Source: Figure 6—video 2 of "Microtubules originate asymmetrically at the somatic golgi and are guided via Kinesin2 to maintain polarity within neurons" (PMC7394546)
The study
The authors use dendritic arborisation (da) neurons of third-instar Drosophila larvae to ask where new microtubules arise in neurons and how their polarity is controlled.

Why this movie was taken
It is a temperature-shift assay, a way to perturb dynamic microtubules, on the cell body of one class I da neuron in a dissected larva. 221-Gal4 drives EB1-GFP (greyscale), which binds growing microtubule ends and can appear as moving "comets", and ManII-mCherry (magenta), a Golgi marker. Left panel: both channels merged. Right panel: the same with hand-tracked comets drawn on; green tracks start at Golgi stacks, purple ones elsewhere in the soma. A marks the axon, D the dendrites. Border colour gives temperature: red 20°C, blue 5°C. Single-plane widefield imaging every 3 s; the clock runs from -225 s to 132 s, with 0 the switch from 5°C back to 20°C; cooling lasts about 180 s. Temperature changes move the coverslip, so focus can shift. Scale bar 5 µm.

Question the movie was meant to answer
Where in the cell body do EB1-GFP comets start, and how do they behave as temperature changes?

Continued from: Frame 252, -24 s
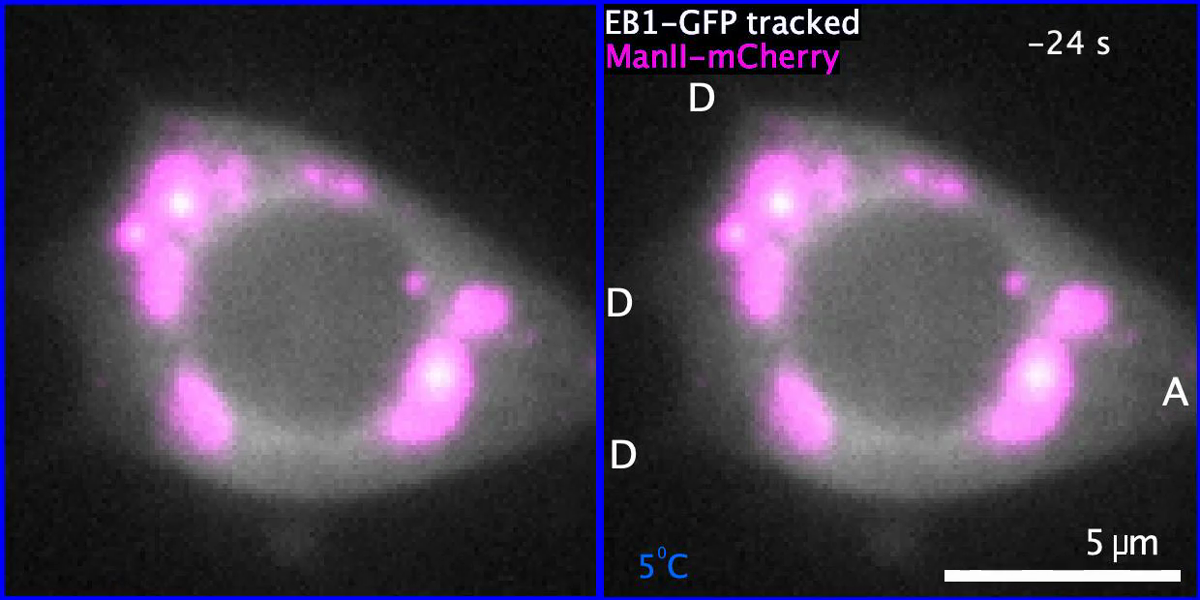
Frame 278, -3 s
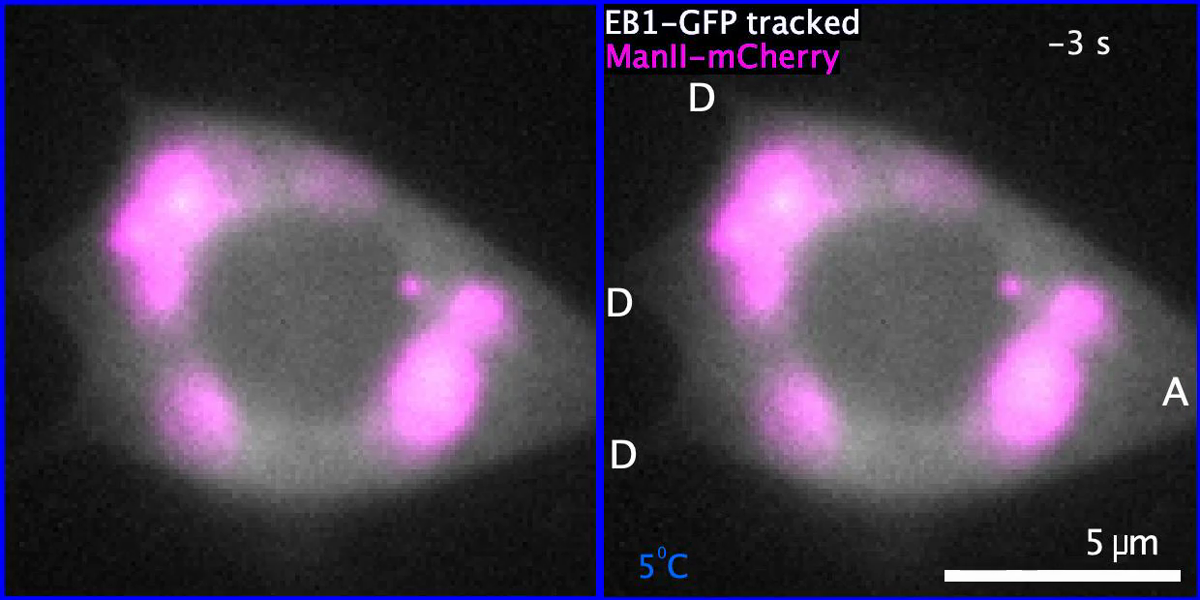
The neuron reaches the end of its roughly three minutes in the cold with microtubule growth still apparently stalled: no EB1-GFP comet is tracked, and the cytoplasmic signal stays smooth from the dendrite bases to the axon side. At 5°C, tubulin addition is probably still too slow to maintain the GTP caps EB1 needs.

The Golgi has not dispersed. Its larger stacks soften gradually and their bright points fade in place, while the small stack beside the nucleus stays fairly sharp and the dendrite bases become clearer. That pattern fits a slow focal drift toward the level seen around -63 to -33 s, rather than membrane or EB1-GFP leaving the stacks.

This is the reference state for rewarming, with separate Golgi stacks and no detectable growth. The blur matters for what follows, because a comet entering focus beside a stack could look like one that started there. Repeated starts at the same stacks would be stronger evidence.

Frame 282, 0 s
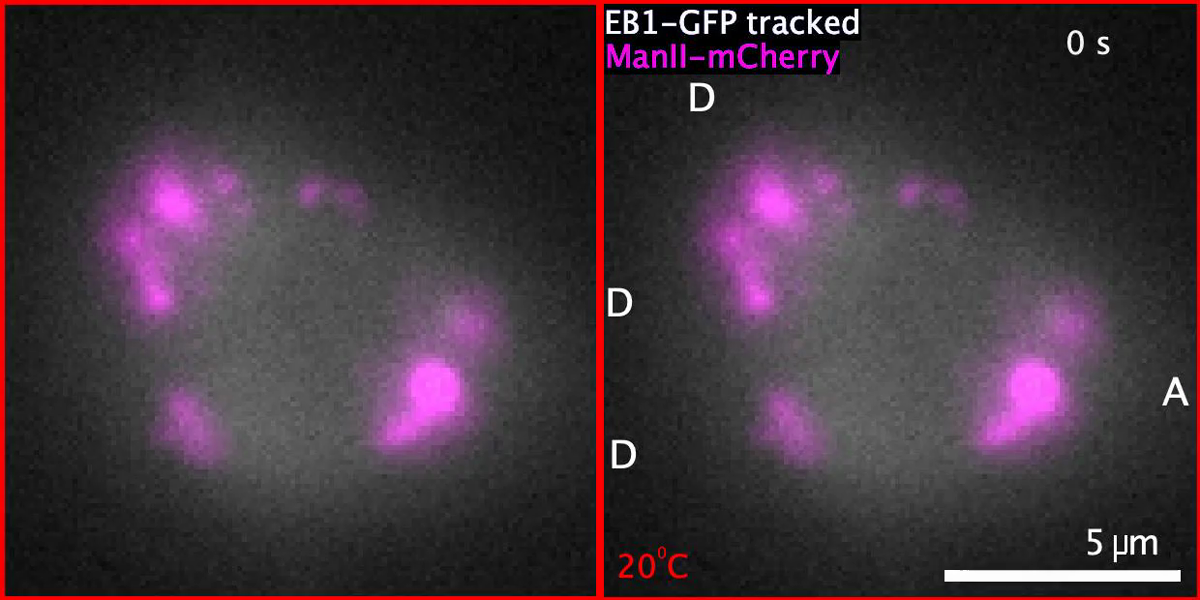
The neuron has just been returned to 20°C, and whether its microtubules have begun to regrow cannot be read yet. Warming should speed tubulin addition and let GTP caps rebuild, but no comet is tracked. EB1-GFP has dimmed to a haze in which the nuclear edge, cell outline and dendrite bases are lost. Real loss of EB1 or cell damage is unlikely within 3 s, so this is most likely the focus jump expected when the coverslip warms.

The Golgi stays in place around the nucleus. The dendrite-side mass resolves into several stacks, a pair sharpens in the cytoplasm between the two large groups, and the small stack beside the nucleus disappears, which fits a new focal level rather than fragmentation. ManII-mCherry is clearer than EB1-GFP, perhaps because the two channels were exposed at slightly different moments during the shift. Absence of comets here is therefore not evidence of a delay in regrowth; the first refocused views will matter.

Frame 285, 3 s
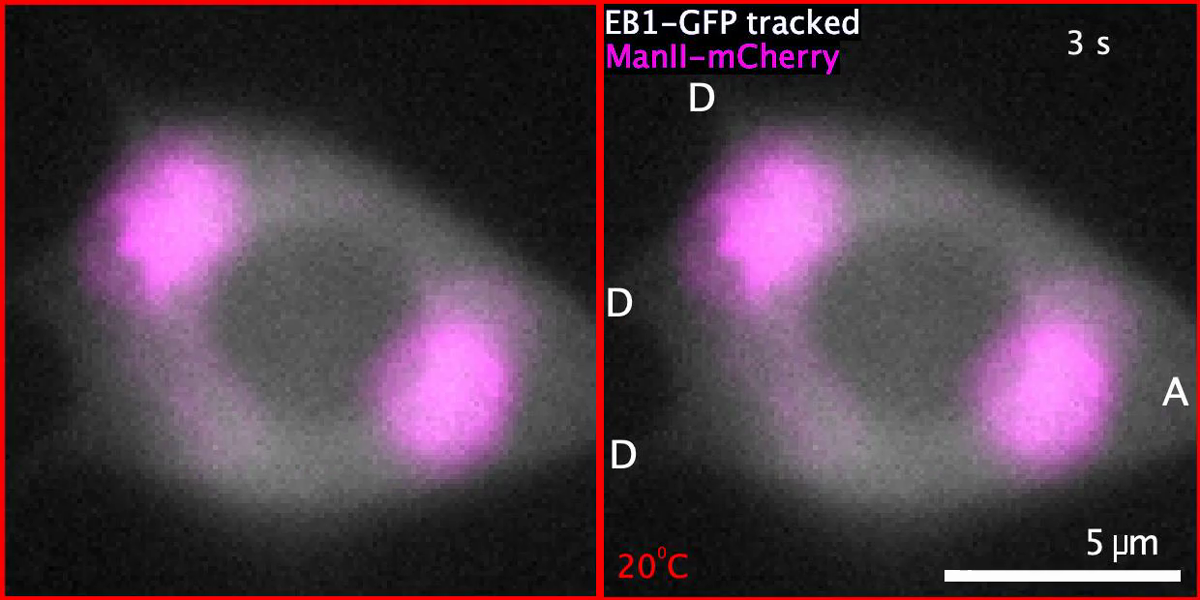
The neuron has not visibly restarted microtubule growth 3 s after the switch to 20°C: no EB1-GFP comet is tracked, and the cytoplasmic signal is still smooth around the nucleus and toward the axon. As the cell warms, GTP-tubulin addition should begin to outpace hydrolysis and rebuild the caps EB1 binds, but the first ends may be too few or too weakly capped to detect, and the cell itself may still be below 20°C.

The soluble EB1-GFP pool is intact. Cytoplasmic signal, cell outline and nuclear edge all return within one 3 s step, which confirms that the dimming at 0 s was defocus. The dendrite-side stacks now merge into one broad mass, the axon-side stack rounds up, and the small pair between them almost vanishes. That is too fast for Golgi fusion, so the section has moved to a level where the stacks are blurred. Their glare could hide the earliest Golgi-derived starts, so only the open cytoplasm can be judged here.

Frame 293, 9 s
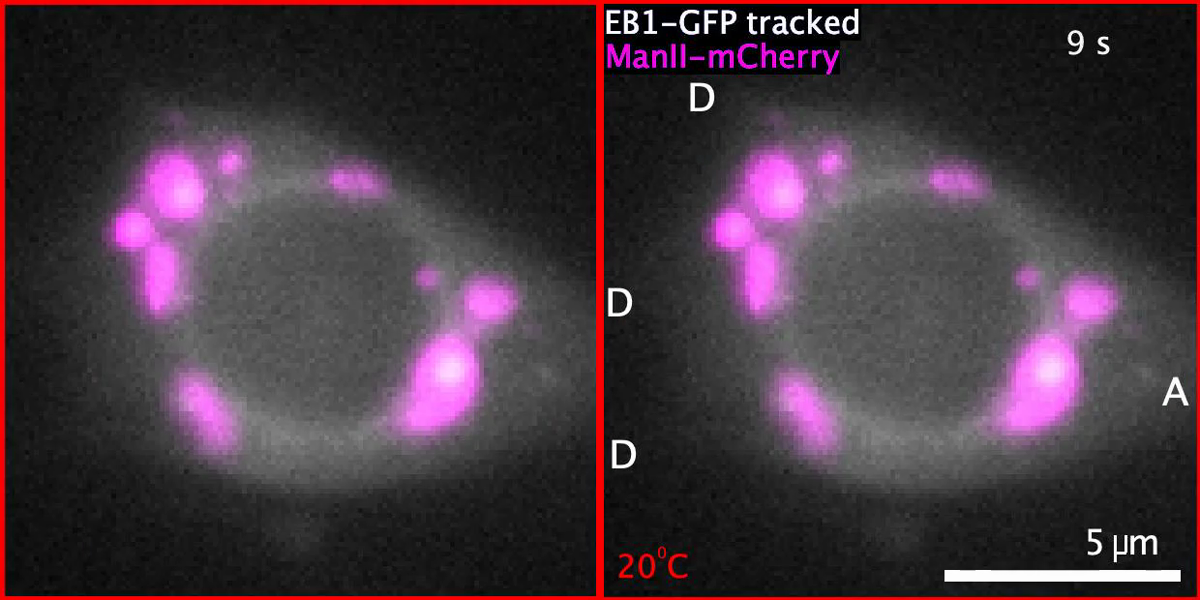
The neuron gives its first sharp view since rewarming at 9 s, and microtubule growth has still not clearly restarted: no EB1-GFP comet is tracked around the nucleus or at the edges of the Golgi stacks. A faint point does show in the cytoplasm toward the axon. It could be an early growing end, but it is untracked, and one sharp frame cannot separate it from a small fixed structure. As tubulin warms, caps should rebuild, so a short lag is plausible while the cell itself warms or new ends form.

The Golgi has come through the cold as separate stacks, now resolved on the dendrite side, along the nucleus and toward the axon. Their swelling into broad discs at 6 s and sharpening by 9 s is a focus change, and the bright centres of those discs are probably optical, not new EB1 foci. The familiar bright points have returned within the large stacks, again favouring fixed features. With less glare, starts at stack edges can now be judged.

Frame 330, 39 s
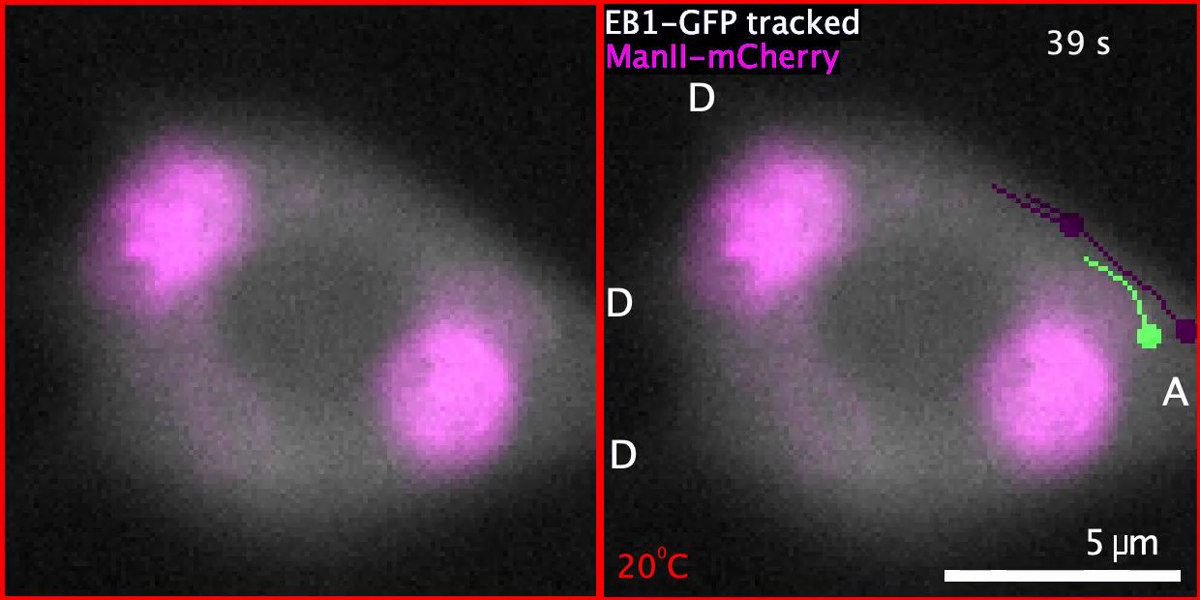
The neuron's microtubules have restarted growth in a burst, probably because warmed tubulin, including subunits the cold may have released, can again add fast enough to maintain GTP caps. The first EB1-GFP comets are tracked at 12 s, and by 27 s eight have begun, as many in 15 s as in the whole 45 s baseline; five are scored as Golgi-derived. Three of these start at the dendrite-side stacks: two run side by side toward a dendrite base and one heads outward. Two start at or beside the smaller axon-side stack and grow toward the axon. Several stacks therefore appear to act as start sites, while three cortical non-Golgi tracks, two toward the axon and one curving round a dendrite base, show they are not the only ones.

Six ends advance at about 0.15–0.19 µm/s and two short ones at about 0.1; the median of 0.18 exceeds roughly 0.13 at baseline, perhaps because more free tubulin is available. The 12 s starts coincide with blur, but later ones appear in sharper views. Repeated Golgi starts favour local nucleation, though regrowth of cold-surviving microtubules remains possible. Two Golgi tracks end by 33 s in fair focus, which fits growth stopping; by 39 s the last dendrite-side tracks have gone and the soma has defocused, so growth there cannot be judged.

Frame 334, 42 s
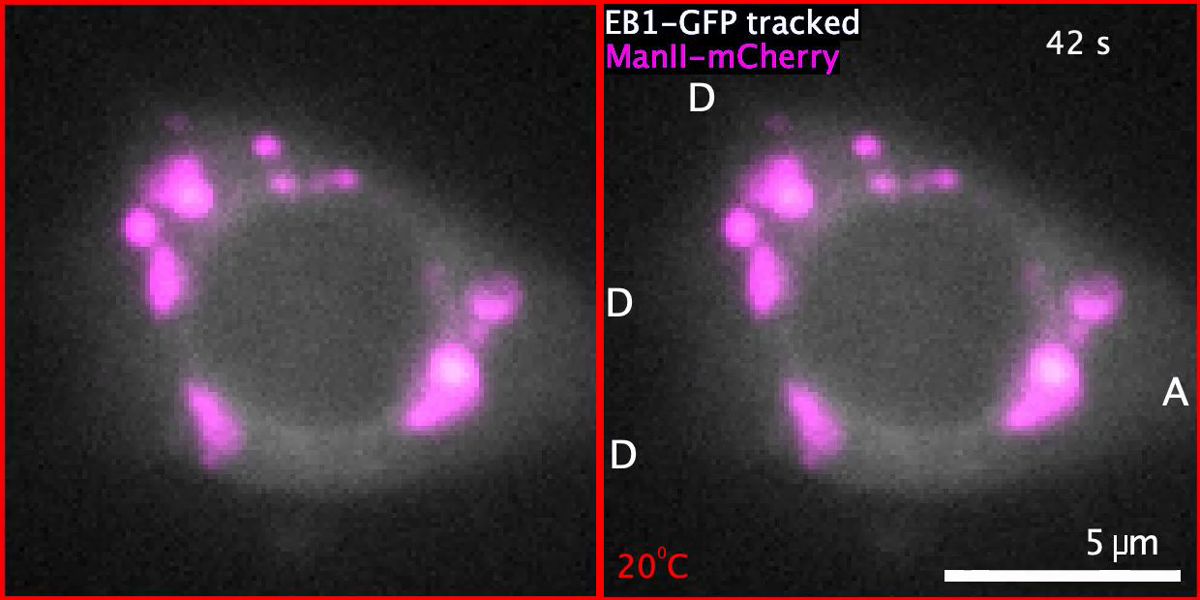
The neuron's three remaining comets, one Golgi-derived and two non-Golgi, all growing on the axon side, lose their tracks in this single 3 s step, but this is unlikely to mean that regrowth has stopped. Warm tubulin should still support GTP caps, and independent ends rarely stop together. The soma has jumped to another focal level at the same moment, with a wide, sharply bounded nucleus and crisp Golgi stacks, so the ends have probably left the plane; one was also close to the edge of the imaged field near the axon.

The Golgi remains as scattered stacks, including small ones along the nucleus between the dendrite and axon sides, and the axon-side stack again shows its fixed bright point. This section therefore gives a clear view of many possible start sites, yet no comet is tracked at any of them. One frame is too short to call that a lull after the burst; the next sharp views will show whether Golgi starts resume.

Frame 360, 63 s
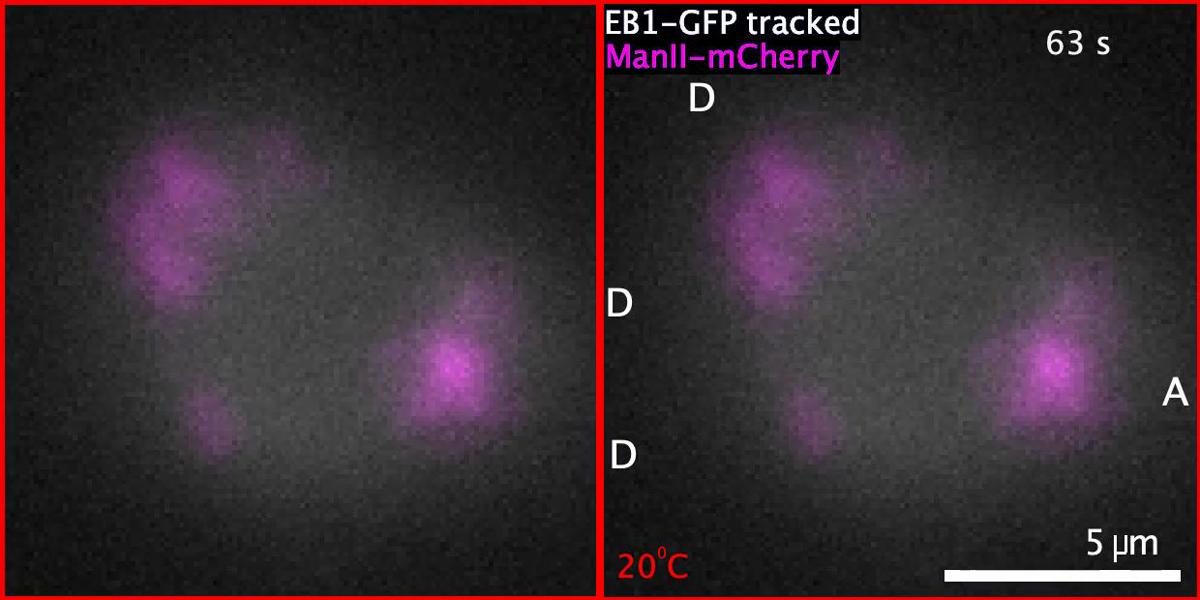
The neuron's Golgi resumes producing microtubule growth, but more sparsely than in the first burst. Three sharp views from 42 to 48 s contain no tracked comet, so a real slackening now looks likelier, at least in this plane. Free tubulin may be falling as it is rebuilt into microtubules, or the first wave after rewarming may have been unusually synchronous.

At 51 s one Golgi-derived comet starts at the tip of the elongated dendrite-side stack. It grows inward, reaching the nuclear margin by 57 s and covering about 0.9 µm by 60 s. At roughly 0.1 µm/s, it is nearer the baseline speed than that of the burst, though one short track is weak evidence. Focus is steady when it appears, so this is a better case for a Golgi start than the comets at 12 s, and a matching EB1-GFP spot can be found at the nuclear margin without its marker. Regrowth of a surviving microtubule remains possible.

By 63 s both markers blur across the soma, so the comet's fate is unknown.

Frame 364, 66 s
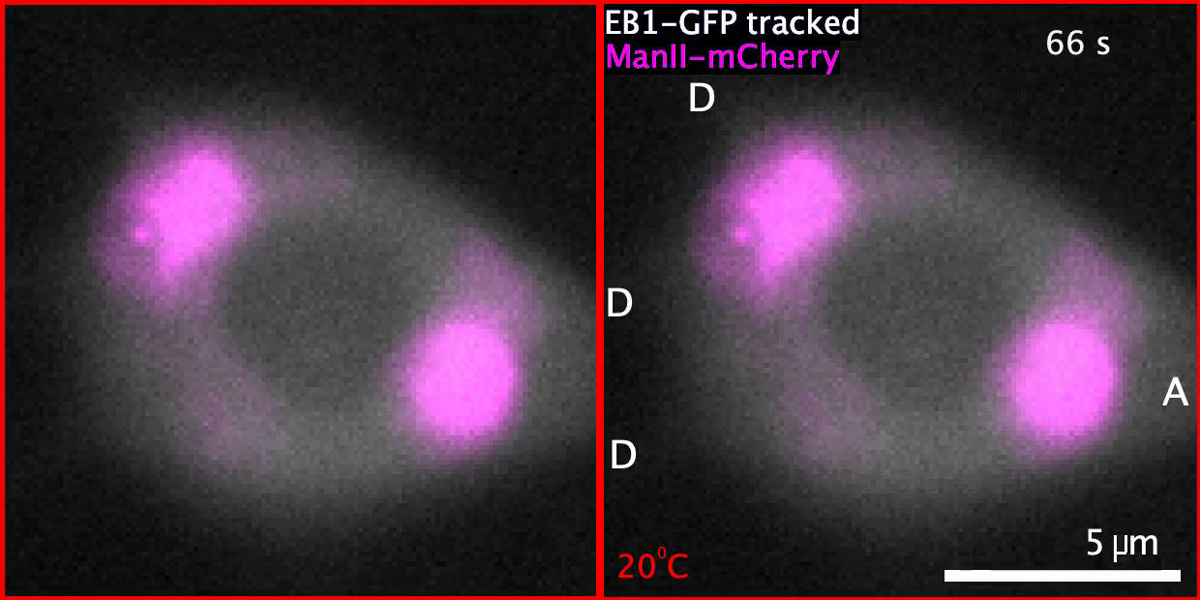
The neuron shows no detectable microtubule growth at 66 s, but this view tests it only partly. EB1-GFP again fills the cytoplasmic shell smoothly around a dimmer nucleus and toward the axon, so the soluble reporter survived the blur at 63 s. The comet that grew inward from the elongated dendrite-side stack has no track now. Its end may have lost its GTP cap or left the plane, and the intervening blur makes these impossible to separate.

The Golgi has not grown or fused. Its two large groups turn into broad, saturated masses while the small stack near a dendrite base fades to haze, all within 3 s, so the section has moved to another level. One compact point at the outer edge of the dendrite-side group is untracked and resembles the earlier fixed points, so it is probably dense Golgi or held EB1-GFP. Starts hidden in the Golgi glare would be missed, so one empty frame adds little to the case for slackening growth.

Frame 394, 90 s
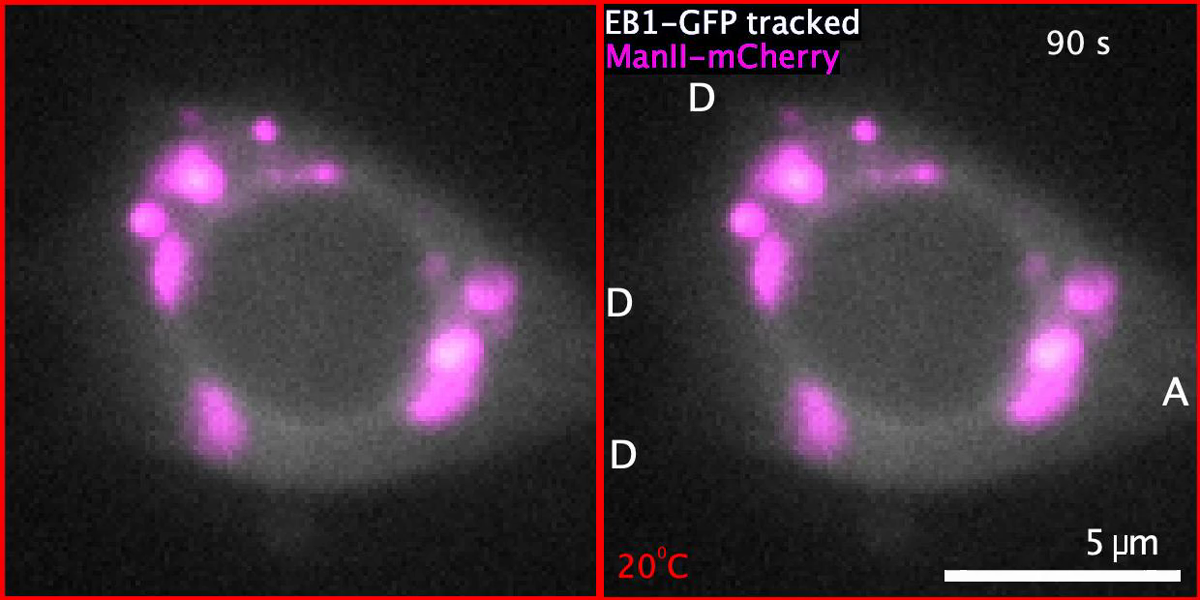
The neuron still grows microtubules, but sparsely: one comet is tracked between 69 and 90 s, and none starts at the Golgi, although many stacks are in focus. This non-Golgi end grows toward the axon along the outer cytoplasm, covering about 1 µm from 72 to 81 s, or 0.12 µm/s, close to baseline. It is first tracked about 1 µm from the nearest small stack, just as focus sharpens, so it could have started earlier outside the plane. Its first position lies only about 0.2 µm from where a non-Golgi comet began at 27 s, and it follows a similar course, which suggests a reused start site, rescue of one microtubule or a shared bundle. Its track is gone by 84 s in similar focus, which fits loss of the cap better than earlier disappearances during blur did. These clearer views strengthen the case that the rewarming burst has subsided, though EB1-GFP is slowly fading, so faint ends are harder to see.

A small ManII-mCherry punctum moves about 1 µm toward the nucleus in steps while its neighbouring stack stays put. That suggests motor-driven transport, probably along existing microtubules, although two puncta in different planes could look similar.

The compact point at 66 s now looks like the defocused centre of a small stack.

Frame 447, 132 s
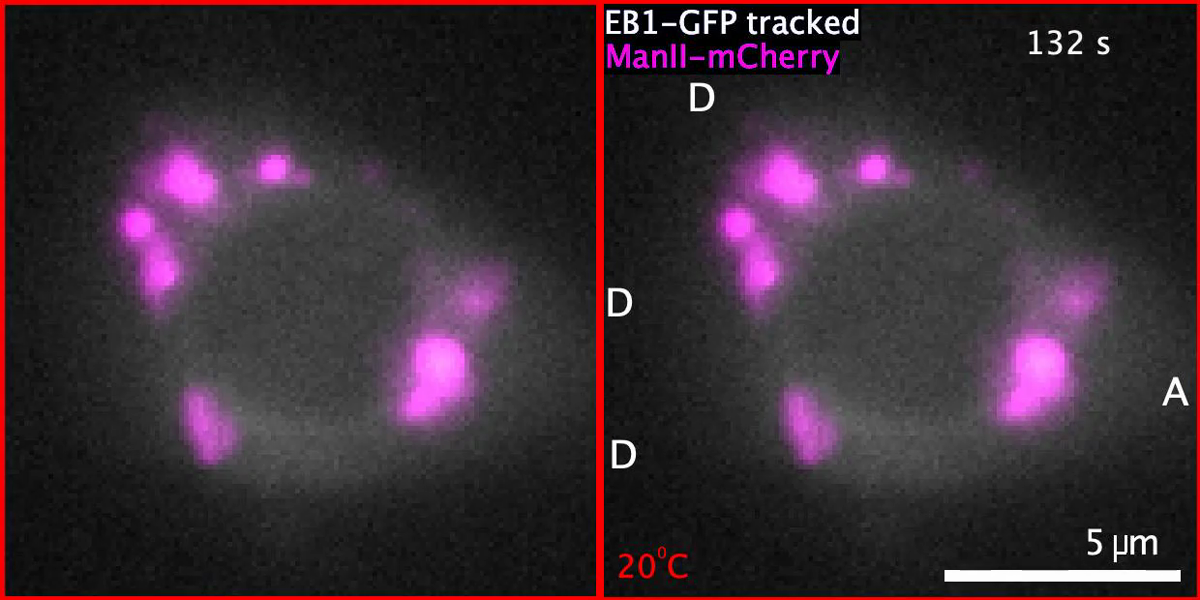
The neuron's Golgi again appears to start microtubules, one at a time: three Golgi-derived comets are tracked from three different stacks, in fairly steady focus. From 93 s one leaves a small stack beside the nucleus toward the axon side, at about 0.14 µm/s. From 108 s another leaves the smaller axon-side stack, at almost the spot where a comet began at 18 s but now running back along the nucleus, at nearly 0.2 µm/s. From 120 s a third heads outward from the dendrite-side group, near a dendrite base. Growth at 69–90 s was therefore probably a lull rather than loss of Golgi starts. Sequential starts at separate stacks, in different directions, favour local nucleation, but regrowth of surviving microtubules remains possible.

The first of these is the least secure. A ManII-mCherry punctum leaves the same small stack with it and stays within about 0.25 µm of it from 93 to 102 s. The Golgi carrier may be riding on the growing end, or the tracked signal may be the carrier itself. The carrier then turns and drifts back about 1.2 µm by 126 s, probably using bidirectional motors. Another punctum joins the small nuclear stack.

By 132 s no comet is tracked, but the view has softened and EB1-GFP has faded, so growth may continue unseen. Cooling appears to have stalled growth reversibly while leaving Golgi stacks organised and able to associate with new starts.

